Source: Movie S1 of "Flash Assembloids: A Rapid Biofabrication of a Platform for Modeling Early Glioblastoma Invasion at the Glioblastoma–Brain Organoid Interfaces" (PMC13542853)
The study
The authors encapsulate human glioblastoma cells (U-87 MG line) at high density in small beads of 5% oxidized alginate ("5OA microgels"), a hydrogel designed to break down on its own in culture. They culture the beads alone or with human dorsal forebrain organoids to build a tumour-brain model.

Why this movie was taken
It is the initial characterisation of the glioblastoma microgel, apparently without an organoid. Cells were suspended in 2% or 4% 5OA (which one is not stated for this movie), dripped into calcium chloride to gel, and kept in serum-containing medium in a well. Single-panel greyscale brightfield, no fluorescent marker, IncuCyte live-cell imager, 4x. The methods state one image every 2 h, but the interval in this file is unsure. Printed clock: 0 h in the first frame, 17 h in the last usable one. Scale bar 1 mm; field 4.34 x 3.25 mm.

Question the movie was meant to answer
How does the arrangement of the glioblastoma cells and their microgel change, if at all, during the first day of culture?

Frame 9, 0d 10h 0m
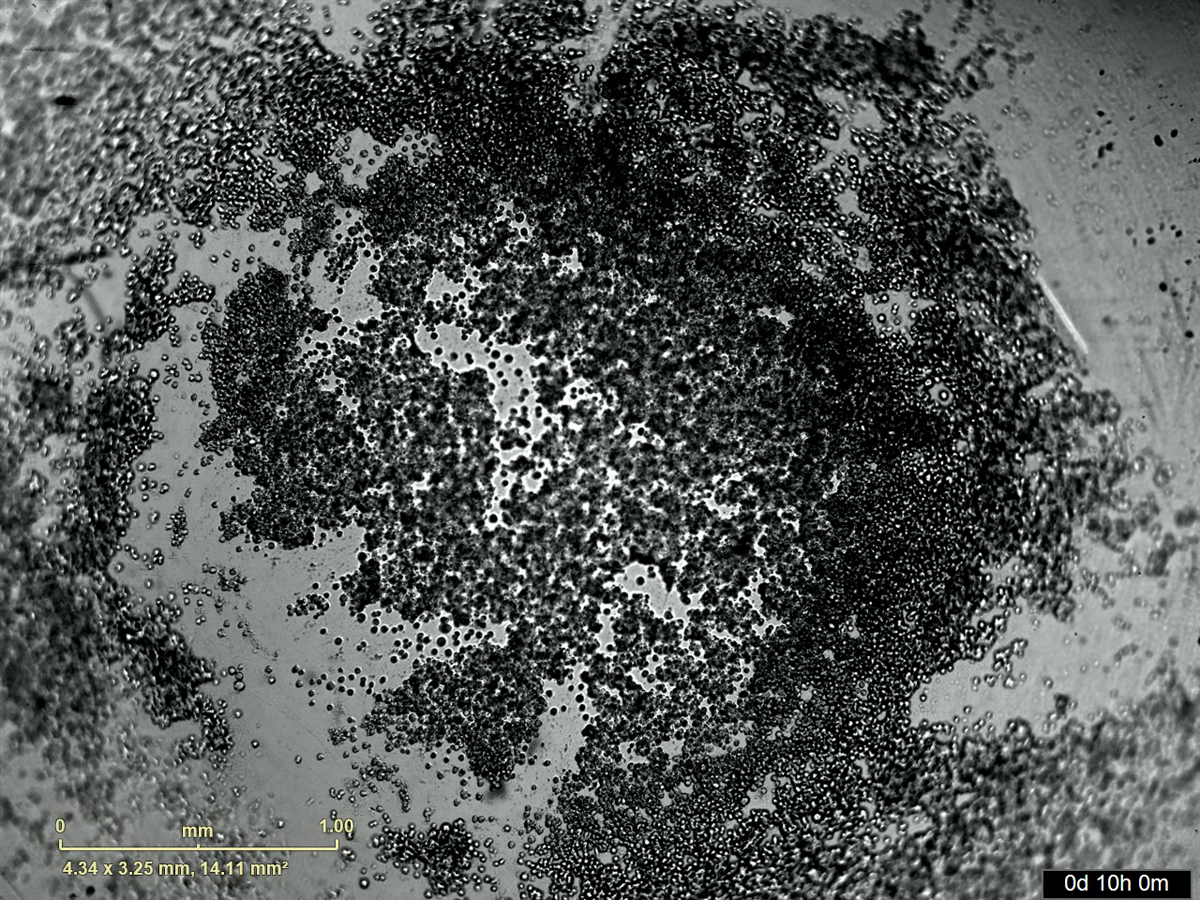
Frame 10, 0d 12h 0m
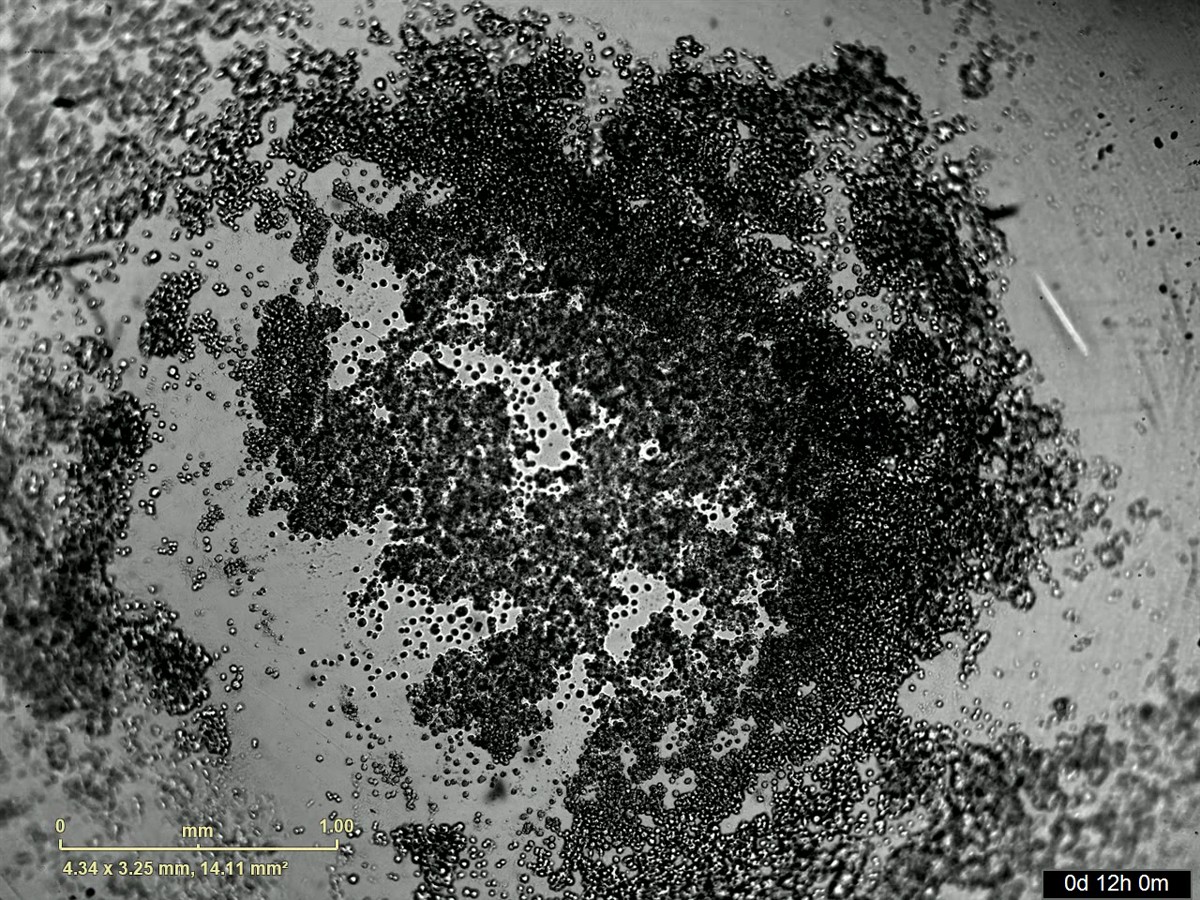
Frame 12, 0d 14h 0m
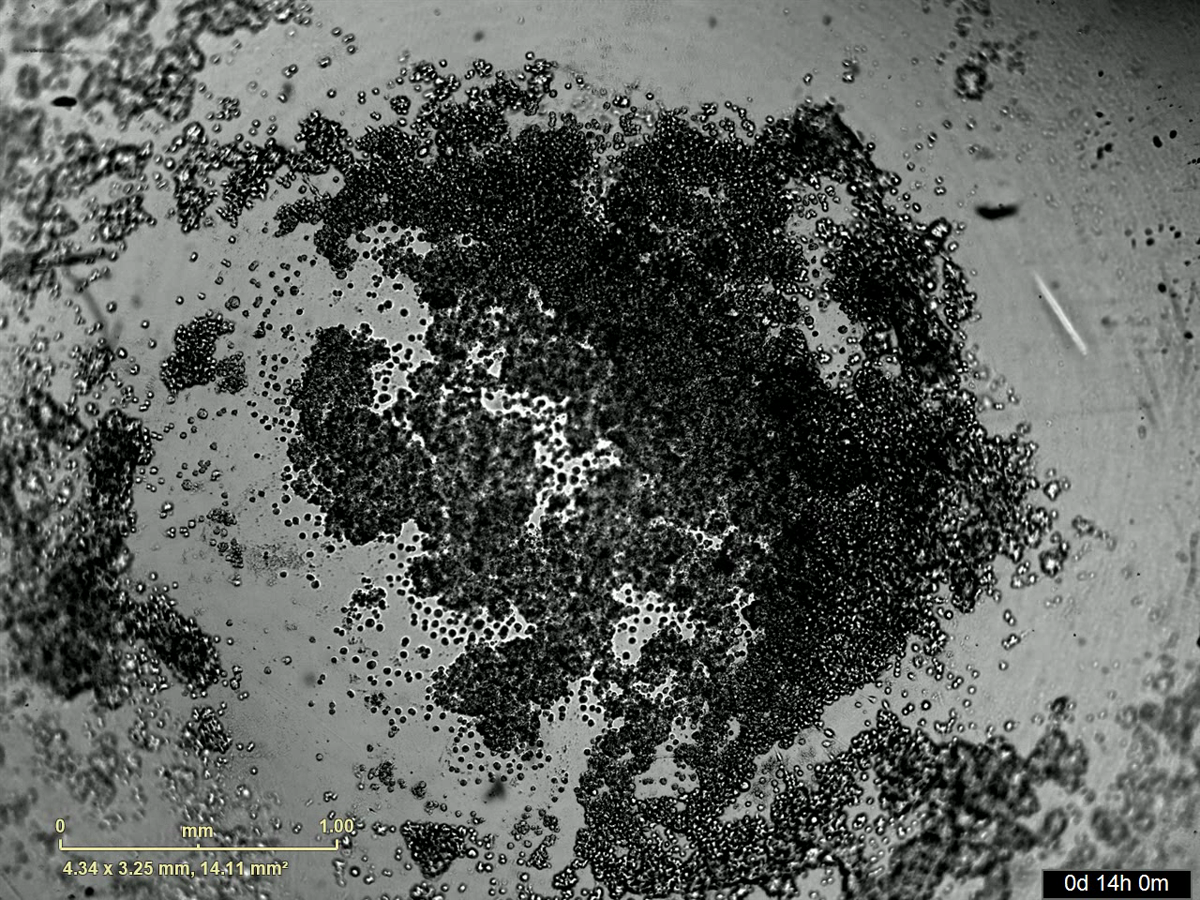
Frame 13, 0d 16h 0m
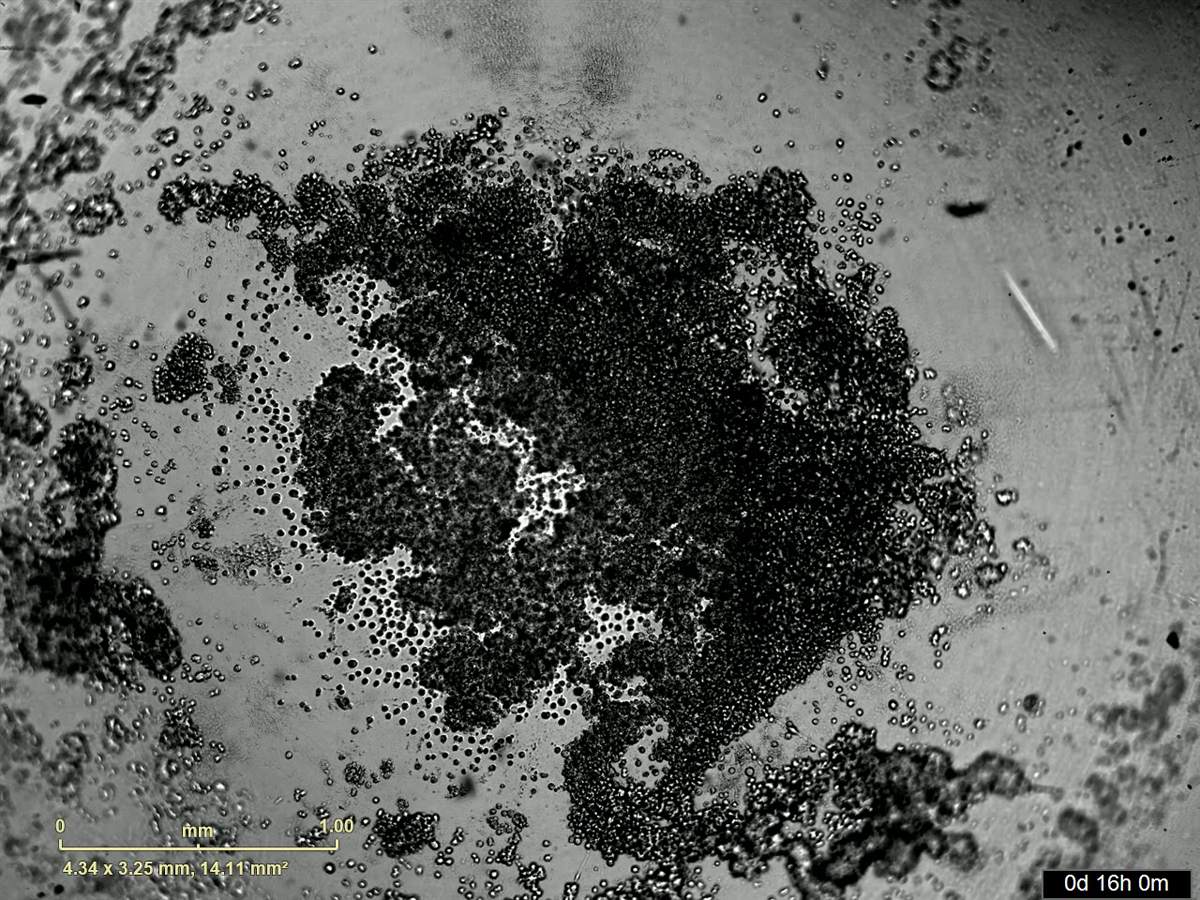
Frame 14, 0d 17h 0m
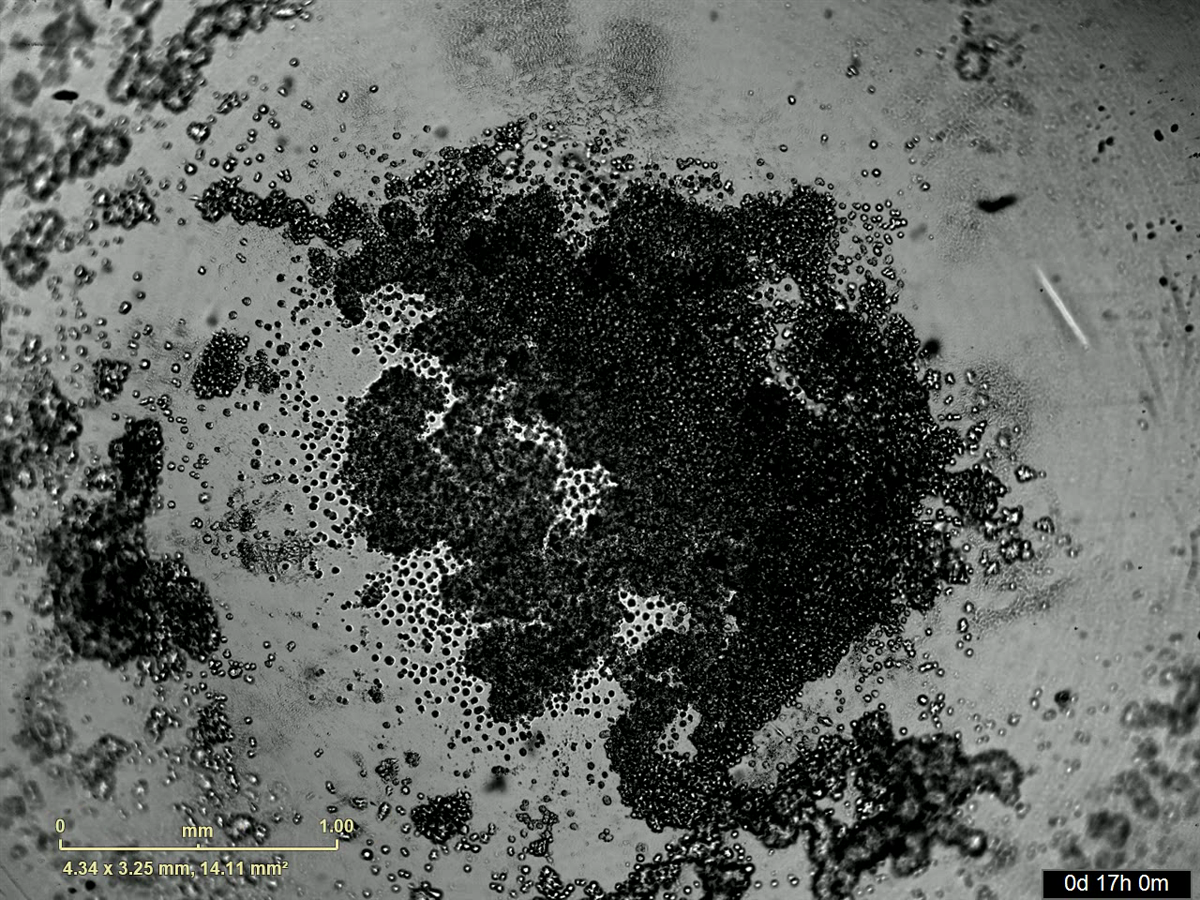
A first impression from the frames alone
Two mechanical populations: a cohesive sheet slides away and exposes round cells that stay where they are. Frames: from 10 h the connected mass withdraws by hundreds of µm. A widening field of single round cells is left behind, mostly moving only a few µm from 14 to 17 h, spaced apart and without visible spreading. Inference: besides being edge cells that failed to hold on, they may be a bottom layer that was always under the sheet and is now uncovered. They could be dead, low in cadherin, still coated in alginate, or weakly stuck to the plastic. The study treats the microgel as a single cell population, so a large non-joining fraction would matter for the tumour model. Their stillness also argues against bulk flow or gravity alone moving the mass.

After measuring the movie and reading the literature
Loose cells beside a contracting tumour clump
As clumped tumour cells pull together in a round-bottom well, loose round cells remain beside them, but most are not found in the same place three hours later, so they do not look like a fixed under-layer being uncovered; where they come from is not known.

What cannot be tested comes first: this is unlabelled brightfield of one well, so cell state, adhesion, residual gel and what lies beneath the clump are unknown.

After the bead weakens, the U-87 cells form a torn, connected clump that draws in. I aligned frames to plate marks, removing a 32-pixel stage jump at 16 h. From 10 to 17 h the main mass shrank from 5.28 to 3.97 mm2 and its left flank withdrew about 430-490 um, although at one lower row the edge moved outward after 12 h. Loose round cells lie beside it, denser near the edge with time. That half of the observation is real.

The other half, that these cells mostly stay within a few um from 14 to 17 h, does not hold. About 23 of 209 have a cell at the old place after three hours, against about 14 by chance; a simulated static field gives 79%, though real detection losses are unmeasured. Results that go the other way: far from the mass persistence is above chance, and over the last hour about 57 of 232 stay, with a modal shift of 3-10 um. Some cells are slow. One large cell moved 61 um towards the mass in 3 h (n=1); a general inward drift is not established.

A layer uncovered in place is therefore not the main account. Of 264 loose cells at 17 h, 174 lie outside the 14 h mass, 70 of them on floor then clean and empty. Newly bared floor is uneven: 34 cells in 0.078 mm2 lower-left, 14 in 0.457 mm2 upper right, with undercounting likely at the right. Yet new floor holds more loose cells than old floor in three regions, cells on always-bare floor fell from 104 to 80, and 90 of 264 sit under the former mass. Partial uncovering, or uncovering followed by movement, stays open.

The plate matters: Methods give U-bottom ultra-low-attachment wells, so round, unattached cells are expected and are no sign of death or low cadherin. A fibrous patch spreading on the floor is unexplained.

The paper reports degradation and aggregation by 24 h and dispersal in Fig. S2, but not leftover cells in the passages read. Its figure images could not be opened. The nearest opened paper, with the same gel, notes that many cells fail to integrate in gel-free controls. What is left as new is small: loose cells beside one gel-derived U-87 clump. Incomplete aggregation is the likeliest account; two populations would need labels and finer time-lapse.

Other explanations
1. Stationary bottom layer uncovered by the sheet (about 10% as main cause). For: new-floor density above old-floor density in three regions; persistence over one hour and far from the mass; 90 of 264 sites were under the 14 h mass. Against: persistence near the mass at chance over 2-3 h; 70 of 264 on formerly empty floor; uneven newly bared density, 34 cells in 0.078 mm2 lower-left, 44 in 0.114 mm2 lower, but 14 in 0.457 mm2 upper right and 45 in 0.763 mm2 top. Caveat: the detector favours dark cells and focus varies across the well, so top and right are probably undercounted; the upper-right floor does look nearly empty by eye. A layer that is uncovered and then moves is NOT excluded.
2. A distinct dead, damaged, low-cadherin or alginate-coated class (about 10%). Untestable here. A spreading fibrous or granular patch on the left floor seen from about 12-17 h and fine specks in Movie S2 may be gel residue, precipitate, debris or contamination; seen by eye, my texture measure did not isolate it.
3. Gravity or flow on the curved floor (contributor, untested). The first reader's argument from stillness fails over 3 h; over 1 h it has some support. Fluid flow was not measured.
4. Stage or focus artefact: the 32 px jump is real and corrected; it does not create the cells.

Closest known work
Nearest opened: PMC12697820. Same 5OA gel, high-density stem cells; gels degrade and condense, and in the cell-only control 'many cells failed to integrate into a 3D cell condensation'. Same: condensation with non-joining cells. Differs: stem cells, days, and non-joining reported for the no-gel control, with the gel said to minimise cell loss. Left as new: only that loose cells also lie beside a U-87 clump formed from 5OA gel, in one well, at hourly scale.
PMC6361217 (opened): spheroid aggregation, compaction and growth in non-adhesive wells, shrinking area over hours; other cell lines, no stragglers in passages read.
PMC11688379 (opened) and PMC10315810 (opened): glioblastoma/U87 spheroids in round-bottom wells; no straggler analysis in passages read.
PMC7787963 (search abstract only): poor aggregation of PKN2-depleted fibroblasts with low motility.

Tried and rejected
Strict patch tracking: only 10-17 of about 325 cells per interval confident; in 10-11 h frames (12 to 13 h) 71% of those few moved 3 px or less, which favours stillness, but n=14. Regional displacement peaks: mostly not clearly above the null maximum before 16 h, though bottom floor cells kept place at 0.45 v null maximum 0.34 for 14-16 h, in favour of stillness there. Assignment tracking: null match rate 0.55-0.67, inward component without a valid null. Patch tracking of the mass: scores too low. Texture area of the fibrous patch: swamped by cells. Local debris and dust as static control: scores too low, so registration rests on right-side plate marks. No chance estimate was made for the site counts of a check.

